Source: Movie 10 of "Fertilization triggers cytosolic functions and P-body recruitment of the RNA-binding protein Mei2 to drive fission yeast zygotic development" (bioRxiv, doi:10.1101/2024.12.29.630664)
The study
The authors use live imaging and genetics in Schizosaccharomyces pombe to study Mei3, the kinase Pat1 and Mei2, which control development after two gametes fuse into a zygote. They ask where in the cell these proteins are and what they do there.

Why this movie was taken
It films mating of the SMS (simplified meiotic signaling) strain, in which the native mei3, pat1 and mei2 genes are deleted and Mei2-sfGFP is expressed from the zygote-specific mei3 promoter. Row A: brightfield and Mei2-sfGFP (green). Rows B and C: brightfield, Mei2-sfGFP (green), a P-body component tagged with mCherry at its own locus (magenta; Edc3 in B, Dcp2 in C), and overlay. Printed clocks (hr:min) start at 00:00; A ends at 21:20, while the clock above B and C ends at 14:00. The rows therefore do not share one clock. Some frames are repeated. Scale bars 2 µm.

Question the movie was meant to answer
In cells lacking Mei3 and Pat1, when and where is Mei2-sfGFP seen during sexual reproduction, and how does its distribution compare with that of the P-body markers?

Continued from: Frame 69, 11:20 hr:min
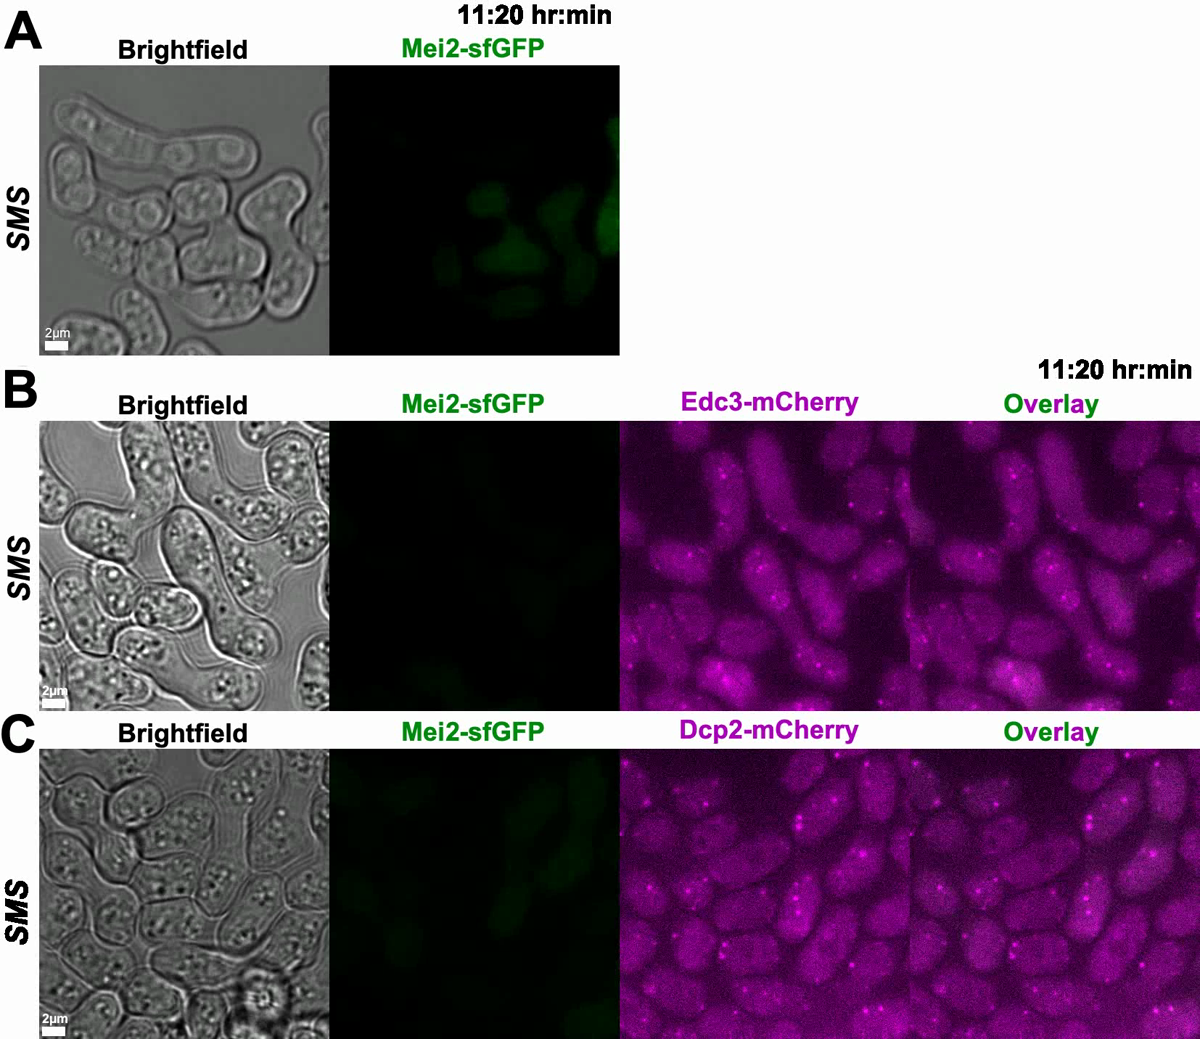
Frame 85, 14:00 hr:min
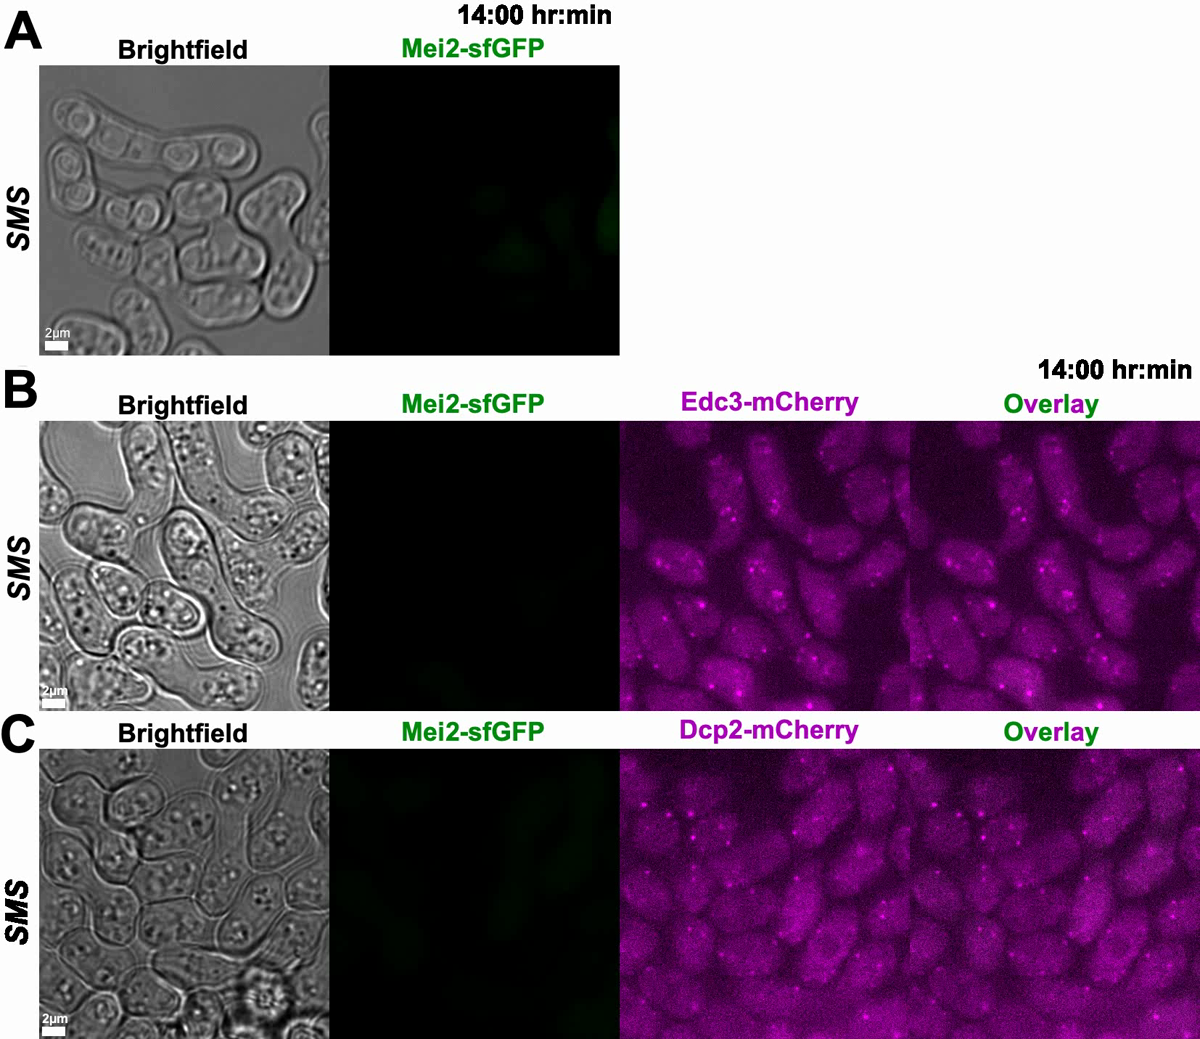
The earliest first-field zygotes carry on maturing spores while Mei2 runs out almost everywhere. Their rounded bodies sharpen between 11:20 and 14:00 into smooth, ring-edged spores, probably as spore walls thicken around the packaged nuclei. About four can be made out in each: two in each half of the leading, bent zygote, and in the second, long zygote two in one half and one crisp plus one fainter in the other. This strengthens the case that Mei2 alone supports sporulation without Pat1 or Mei3. The younger zygotes remain granular and undivided, still lagging in the order they switched on.

Their remaining Mei2 sinks gradually to near background and stays even, with no convincing foci; the edge zygote is the last to keep a faint glow. Turnover without new synthesis explains this best, with some bleaching possible.

P-bodies outlive Mei2 to the end of the Edc3 and Dcp2 recordings, their puncta shifting from frame to frame without a clear trend. In the Edc3 field, the third pair develops rounded, ring-like outlines from about 13:00, two in its upper half that persist to 14:00. These may be its first spores, but they are not yet crisp. I see none in the Dcp2 field.

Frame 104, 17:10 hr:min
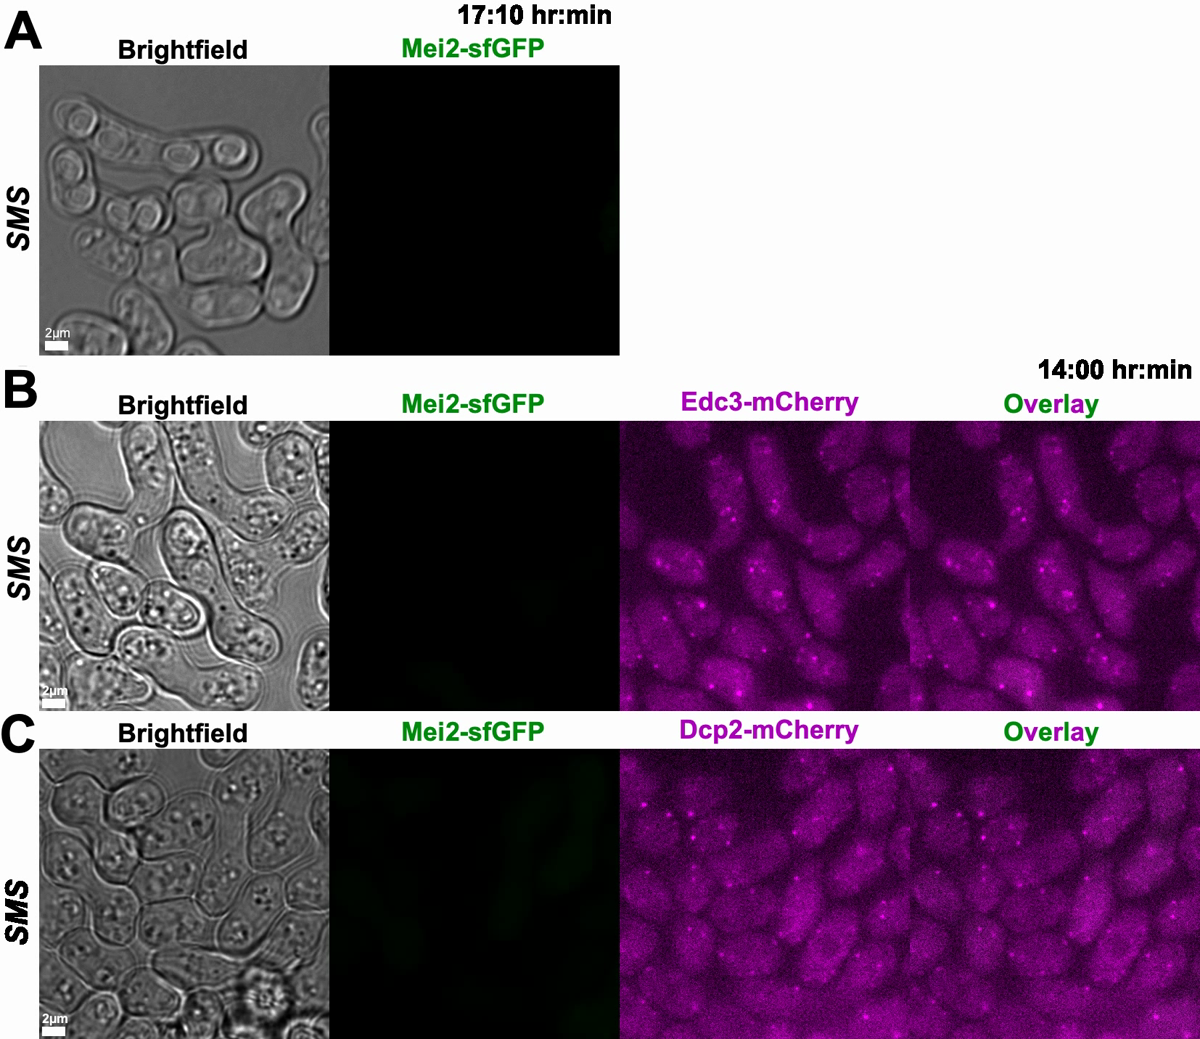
The two earliest zygotes in the first field now look like near-mature asci, and Mei2 has all but disappeared. Their ring-edged spores hold their positions and stay crisp, about four in each and roughly two per half, although one in the second, long zygote stays faint. This fits four meiotic products being packaged, and so two meiotic divisions without Pat1 or Mei3, though brightfield cannot show the chromosomes.

The younger zygotes lose their last even Mei2 signal by about 16:10, and the edge zygote is barely detectable at 17:10. Their coarse granules give way to a smoother interior from about 15:10. By 17:10 the lowest part of the cluster holds one rounded body, and hints of rounded outlines appear in the upper part of the cluster and the neighbouring bent zygote. This may be early spore formation, hours behind the leaders, but focus could contribute.

The Edc3 and Dcp2 fields are held at their final 14:00 frame, so they say nothing new about P-bodies.

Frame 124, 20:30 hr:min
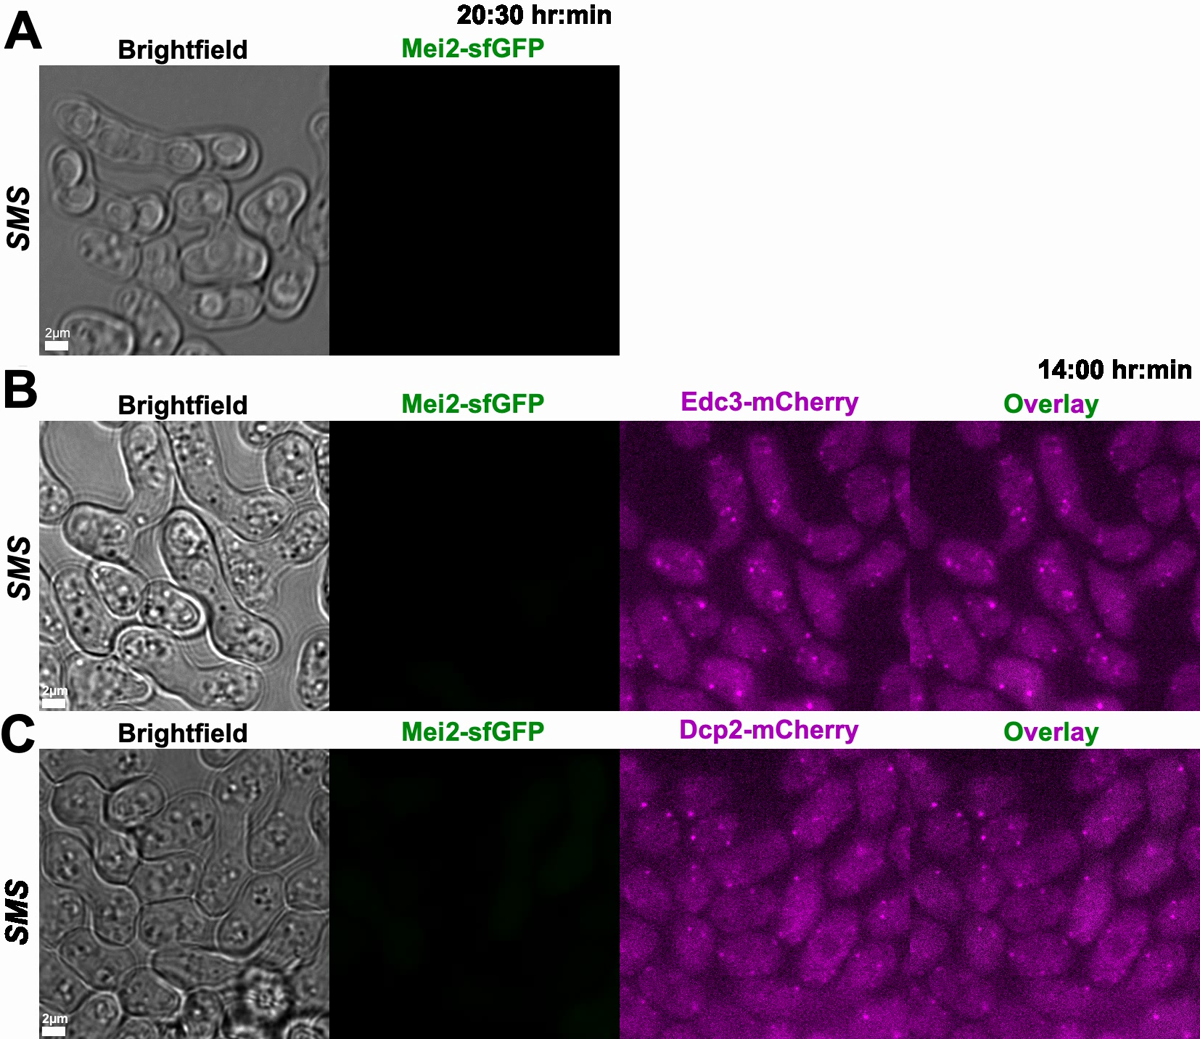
The later zygotes in the first field are now forming spores too, so sporulation without Pat1 or Mei3 is not confined to the two early pairs. The lowest part of the cluster shows one clear rounded body by 17:40 and two side by side from about 18:20; its partner half shows a rounded outline by 18:50 and probably two by 20:00. Rounded outlines also firm up in both halves of the bent zygote and in the cluster's upper and middle parts through 20:00. Because they persist, they support the early spore formation I suspected at 17:10, although focus softens by 20:30 and I cannot count four in each. In other work SMS zygotes sporulate as often as wild type (PMC7815208), which fits.

These zygotes switched on Mei2 roughly two to three hours after the leaders, yet their spores appear about seven hours later. Mei2 onset alone therefore does not set the pace; meiotic progression or nutrient reserves probably vary too. Mei2 is undetectable apart from a last trace in the edge zygote until about 19:00, so visible spore assembly again follows its loss.

The early asci keep their spores, with no release seen. A granular neighbour remains undivided. The P-body fields are still held at 14:00.

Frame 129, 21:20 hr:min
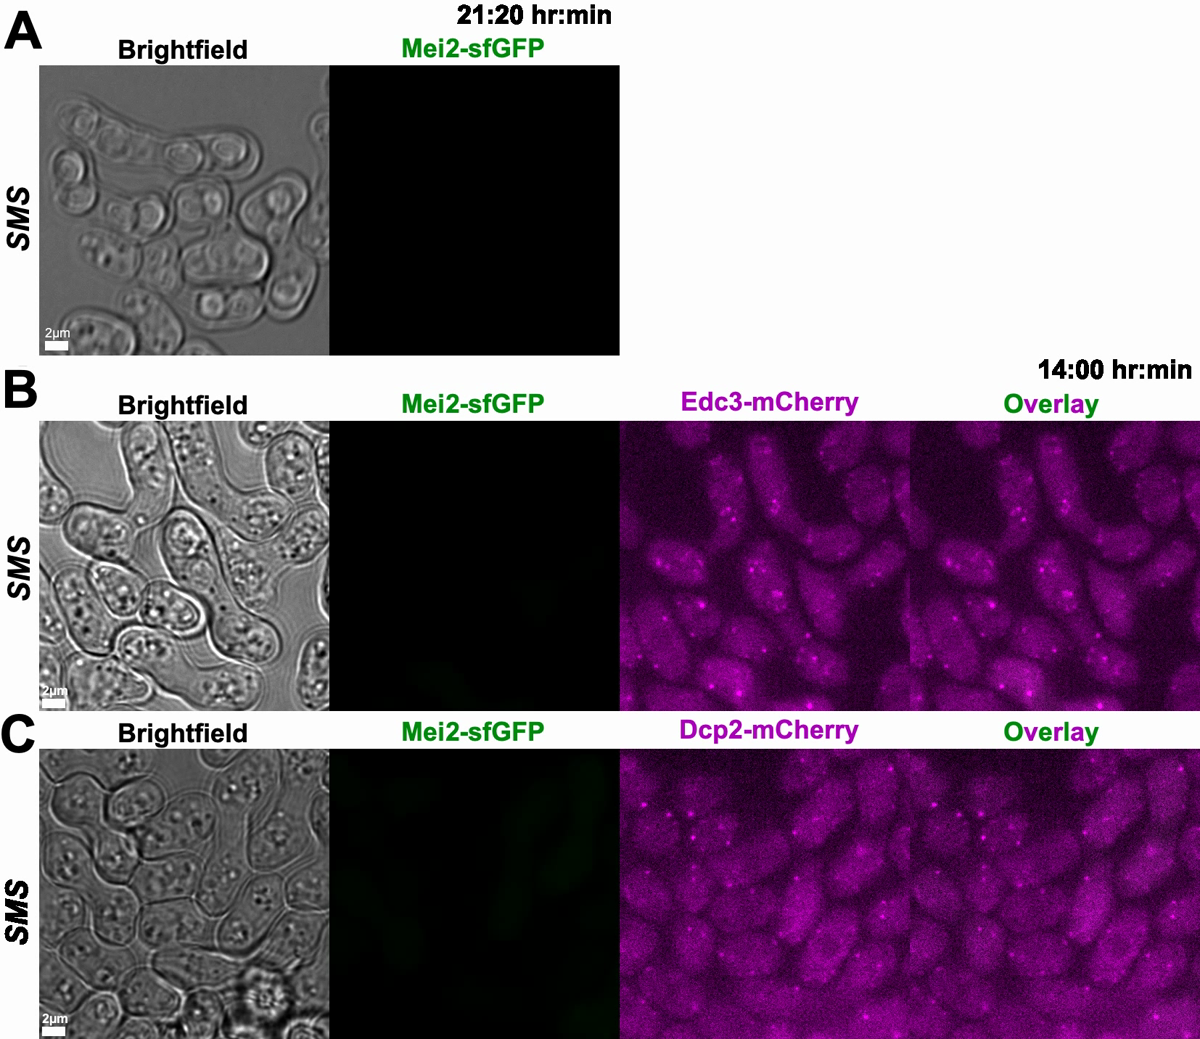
The later zygotes in the first field keep their newly formed spores and appear to be refining them, with no large change in 50 minutes. In the lowest part of the cluster, two bodies again stand out side by side, and its partner half shows two fainter outlines, so this zygote probably holds four. The upper part of the cluster now clearly shows two as well. Their persistence supports real spores, though much of the added crispness is probably focus recovering after 20:30. The middle part stays hard to resolve, and I still cannot count four in the other later zygotes.

The early asci remain intact. In other work, spores are freed when the ascus wall is digested, and no such release is seen here. Mei2 stays undetectable, with no second wave of mei3-promoter activity, so the protein is confined to a transient period after fusion and is gone well before spores mature. The granular neighbour still looks undivided. The P-body fields remain held at 14:00, so they cannot show whether those condensates persist into late sporulation.

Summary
Starved fission yeast gametes fuse into zygotes. In wild type, fusion switches on mei3, and Mei3 blocks Pat1 to free Mei2. In the SMS strain, the mei3 promoter makes Mei2-sfGFP directly. P-bodies carrying Edc3 or Dcp2 exist in cells without detectable Mei2. Zygotes switch on one by one: two Dcp2-field pairs are already faint at 00:00, the Edc3 field starts at about 00:10, and the first field runs from about 01:30 to 04:40. One Edc3-field pair fuses in view at about 01:40 and shows Mei2 within roughly 20 minutes. Mei2 usually fills both halves first, then forms foci within about 20–40 minutes. Most foci match Edc3 or Dcp2, so Mei2 probably joins existing condensates through RNA or protein contacts. Each zygote then loses Mei2 foci and later total signal, roughly in order of activation, while P-bodies remain. In the first field, the two earliest zygotes show spore-like bodies from about 10:20 and about four each by 14:00. Later zygotes form spores from about 17:10–18:50, after Mei2 has become undetectable. This supports sporulation without Pat1 or Mei3, and SMS zygotes are reported to sporulate at wild-type rates (PMC7815208).

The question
The movie answers this partly. Timing is clear: Mei2 appears only in paired cells, stays dark in unmated cells, including one that divides at 07:20–08:10, nears background by 14:00 and is undetectable at 21:20, so it is a transient zygotic protein. In companion wild-type movies gametes already hold Mei2, so the dark gametes here follow from the promoter. Location is fairly clear: Mei2 is diffuse in the cytoplasm and enriched in foci. In the sharper frames about 70–100% of foci lie on an Edc3 or Dcp2 punctum, against about 10–25% expected by chance nearby. Association is incomplete, because many P-bodies lack visible Mei2 and much Mei2 stays diffuse. P-bodies persist after Mei2 is lost (11:20–14:00). The movie cannot show whether any focus is the nuclear Mei2 dot, or P-bodies during late sporulation, because the marker fields stop at 14:00.

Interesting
First, Mei2 foci fade while diffuse Mei2 is still plentiful. The second first-field zygote is bright but nearly even at 05:40, and the third Edc3 pair is punctate at 01:20 but even at about 04:00 with similar total Mei2, although its Edc3 puncta remain. Mei2 may be released as its RNA partners change. Confidence is moderate, since focus drifts. Z-stacks with Edc3, FRAP and RNA-binding mutants would test this.

Second, Mei2 disappears although Pat1, which promotes its degradation in wild type, is absent. Each zygote's signal halves in roughly 1.5–2 hours once its decline begins. Promoter shutoff plus Pat1-independent turnover could explain it; the ubiquitin ligases Ubr1 and Mot2, which limit Mei2 in vegetative cells (PMC5614563), are candidates. Confidence in the loss is high, in the mechanism low, because bleaching may contribute. Reduced illumination, a promoter reporter and ligase mutants would help.

Third, later first-field zygotes switch on Mei2 about two to three hours after the leaders but show spores about seven hours later. Several reach higher Mei2 levels, but the lowest one peaks below the leaders and is also late, so excess Mei2 is an unlikely sole cause; starvation or light exposure might slow meiosis. Confidence is low with so few zygotes. Varying promoter strength while tracking nuclear divisions in many zygotes would separate these.

